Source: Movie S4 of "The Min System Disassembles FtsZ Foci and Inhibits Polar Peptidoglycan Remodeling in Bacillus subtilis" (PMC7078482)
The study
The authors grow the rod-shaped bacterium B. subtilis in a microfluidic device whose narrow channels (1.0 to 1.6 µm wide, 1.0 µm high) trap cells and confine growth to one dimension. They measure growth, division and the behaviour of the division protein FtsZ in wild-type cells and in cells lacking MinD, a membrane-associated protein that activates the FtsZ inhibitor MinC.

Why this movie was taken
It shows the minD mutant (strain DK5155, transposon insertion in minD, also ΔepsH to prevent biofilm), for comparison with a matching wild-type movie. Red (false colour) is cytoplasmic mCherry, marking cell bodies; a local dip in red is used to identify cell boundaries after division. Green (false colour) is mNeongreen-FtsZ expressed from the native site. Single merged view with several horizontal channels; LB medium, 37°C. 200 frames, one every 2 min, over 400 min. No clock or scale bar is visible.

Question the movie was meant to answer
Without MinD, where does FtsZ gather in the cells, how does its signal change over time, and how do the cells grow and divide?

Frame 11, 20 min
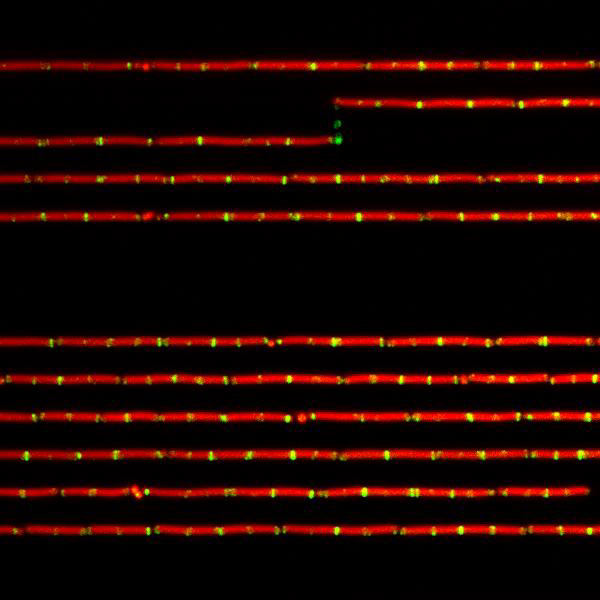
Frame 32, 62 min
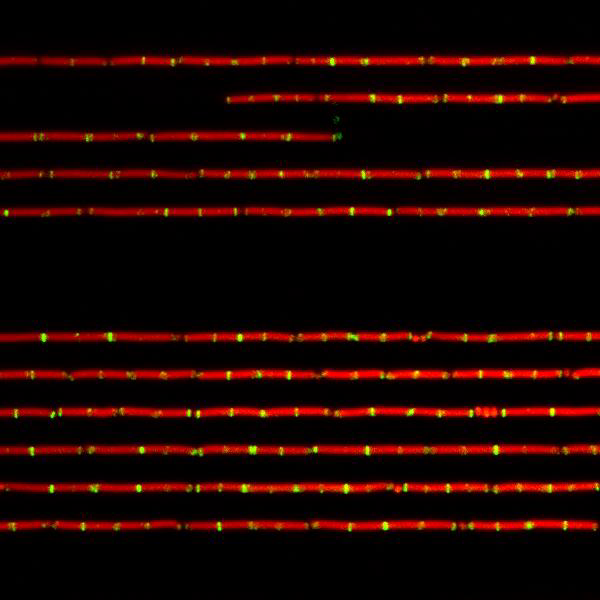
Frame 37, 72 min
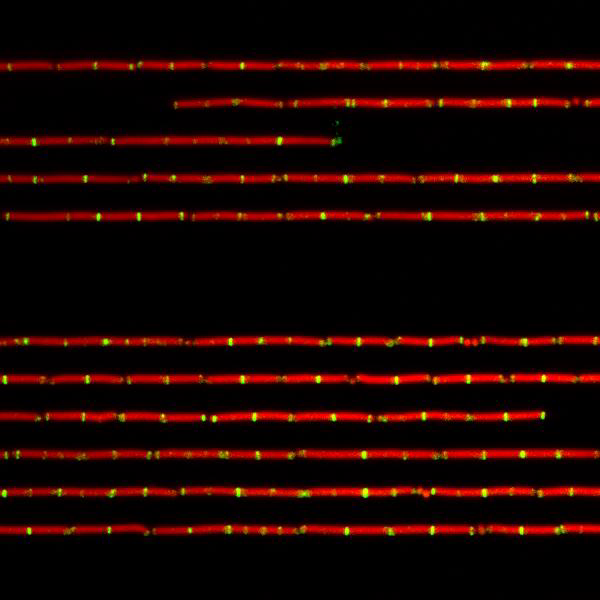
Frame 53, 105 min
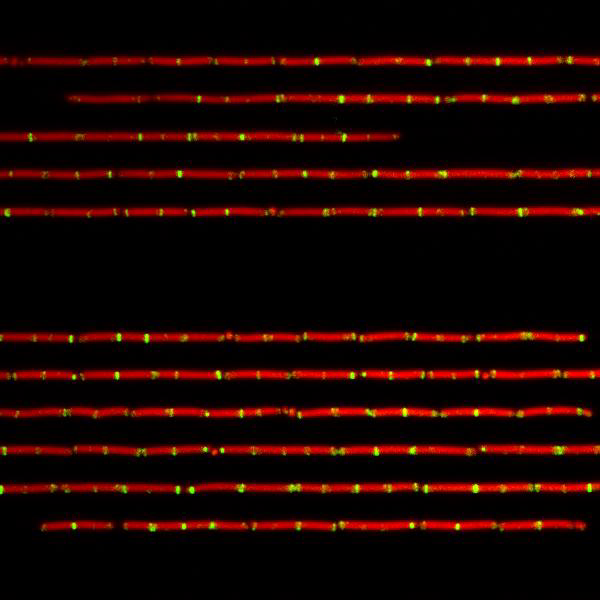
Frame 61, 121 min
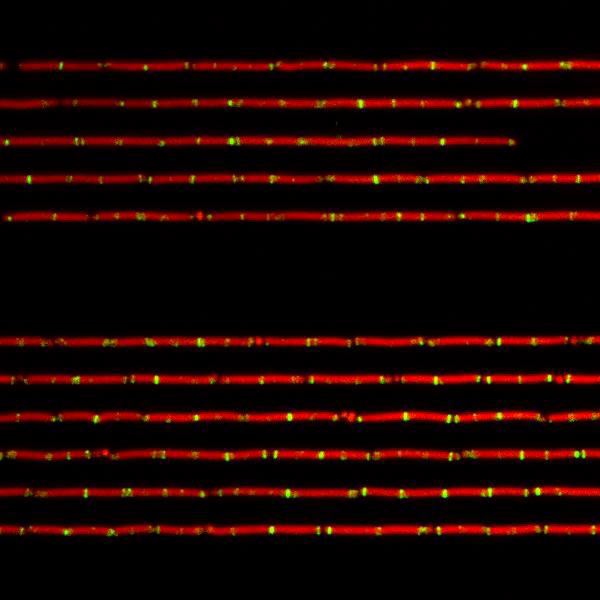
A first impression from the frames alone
Two separate cells on either side of a minicell seem to divide again at their facing poles at about the same time. Frames: at three sites FtsZ lies loose at both adjoining poles in the same period, and a dim body then appears on each side of the original minicell. The two long cells no longer share cytoplasm across it. Inference: the extra septum may run on a timer started when the previous septum closed, or on the shared cell-cycle phase of sister cells. Either would make polar reuse a clocked event, not a random one. Three chosen sites could be coincidence.

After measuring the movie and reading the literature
Facing poles are usually out of step
Two bacterial cells facing each other sometimes pinch off tiny DNA-free minicells at the same moment, but in 31 facing pairs from this one movie only 8 did so within six minutes, which is not clearly more than chance.

Three limits come first. The finding concerns cells on both sides of an existing minicell, while most pairs I could count are first-round pairs, the two poles made by one medial division. My only across-minicell test failed its control. The mid-cell ring phase was not compared. There is one movie, one unblinded scorer and no independent replicate (S3 is the same recording).

Without Min, B. subtilis keeps FtsZ at each new pole and can divide there again, shedding minicells. At two of the three named places a small body does appear on both sides within about two frames; at the third the gap may be ten frames.

Is this the rule? I followed division sites in all eleven channels in a co-moving frame and scored when each facing pole's FtsZ focus dispersed and stepped inward. Of 31 pairs, 8 closed within 6 minutes and 17 were at least 20 minutes apart. At site 28 the left pole closed at frame 64 while the right was undivided at 93; sites 18 and 136 were in step.

Because facing poles share a birth, I compared them with left and right poles shuffled between sites after aligning to birth. Real pairs were slightly but not significantly closer (7.5 versus 8.6 frames, p = 0.18). Including pairs in which one pole had not yet divided, close pairs were 28% versus 18% (p = 0.13), and widely separated pairs were no rarer than shuffled ones. The waiting-time correlation was 0.30, interval -0.20 to 0.65. FtsZ traces gave no significant excess; an earlier positive (p = 0.019) came before births and duplicates were corrected. A strong correlation of 0.7 would nearly always have been found; 0.3 would usually be missed. So, for first-round pairs here, tight locking is unlikely and weak coupling is open. For pairs across a minicell the examples are mixed: site 131 closes in step, sites 106 and 144 do not.

The paper plots broad polar division times, similar for old and new poles, and treats either pole as equally likely to divide. Fig 6 shows simultaneous or offset divisions within one compartment. No figure viewed pairs facing poles. Rows of minicells from repeated division and variable polar waits in E. coli without Min are published. What is added is only a negative count.

Best reading: the reader saw the in-step minority of ordinary, variably timed polar divisions. The mechanism is untested.

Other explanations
1. Weak shared timing between facing cells (size or growth rate inherited at birth): about 20%. For: r = 0.30 and the excess of close pairs. Against: not significant; the interval -0.20 to 0.65 includes zero. Power for r = 0.3 is only 0.32, so this is undecided.
2. A precise timer or shared cycle clock: about 3%. Against: 17 of 31 gaps of 20 min or more; site 28 left at 64, right undivided at 93; site 157 right at 60, left undivided at 87. A clock counting from the last septum would also stagger the sides after a one-sided first minicell (inference). The across-minicell case itself rests on few examples, so a clock limited to that round is poorly tested.
3. Imaging artefact producing the three sites: about 2%. For: y shifts, frame-wise brightness changes and compression dips at bright rings. Against: the new bodies persist at all three sites; same-frame unrelated poles correlate only 0.01-0.05.

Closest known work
Nearest: PMC7078482 (source; passages and figures opened). Same movie and strain; gives polar division-time distributions but does not compare facing poles.
PMC2844427 (passages opened): B. subtilis min mutants, a persistent divisome divides repeatedly, up to four minicells in a row. Same site reuse; no side-to-side timing in the passages read.
PMC4121188 (passages opened): E. coli without Min, long, variable polar waiting times; one model draws a separate waiting time for each new pole. Different organism; no sister-pole comparison in the passages read.
PMC7858058 opened, no keyword match. Others seen only as search openings. The sister-cell synchrony search returned irrelevant papers.
Left as new: only the negative pairing count (8 of 31), in one movie.

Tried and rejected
Results against my reading: first automated trace correlation r = 0.148 vs 0.022, p = 0.019, 64 sites. It used births from the red dip and repeated lineages (137, 138, 140 identical). With hand-checked births and duplicates reduced it was null. Also r = 0.30 and the excess of close pairs.
Other: peak-time gap 10.7 vs 11.2 frames, p = 0.27.
Failed controls: ring dispersal at birth gave r = -0.16 where it should be high. The across-minicell trace test (19-23 sites, r = 0.01-0.04, p = 0.41-0.51) gave 0.78, -0.53 and -0.17 at the reader's own three sites, so it cannot detect the claimed event and its null does not count. The trace measure separates eye-scored in-step pairs (0.62) from staggered ones (-0.45), but both use the same FtsZ signal, so this is partly circular.
Limits: one unblinded scorer; ambiguous sites omitted (e.g. 3, 7, 23); a check gave no output and was replaced by a check.

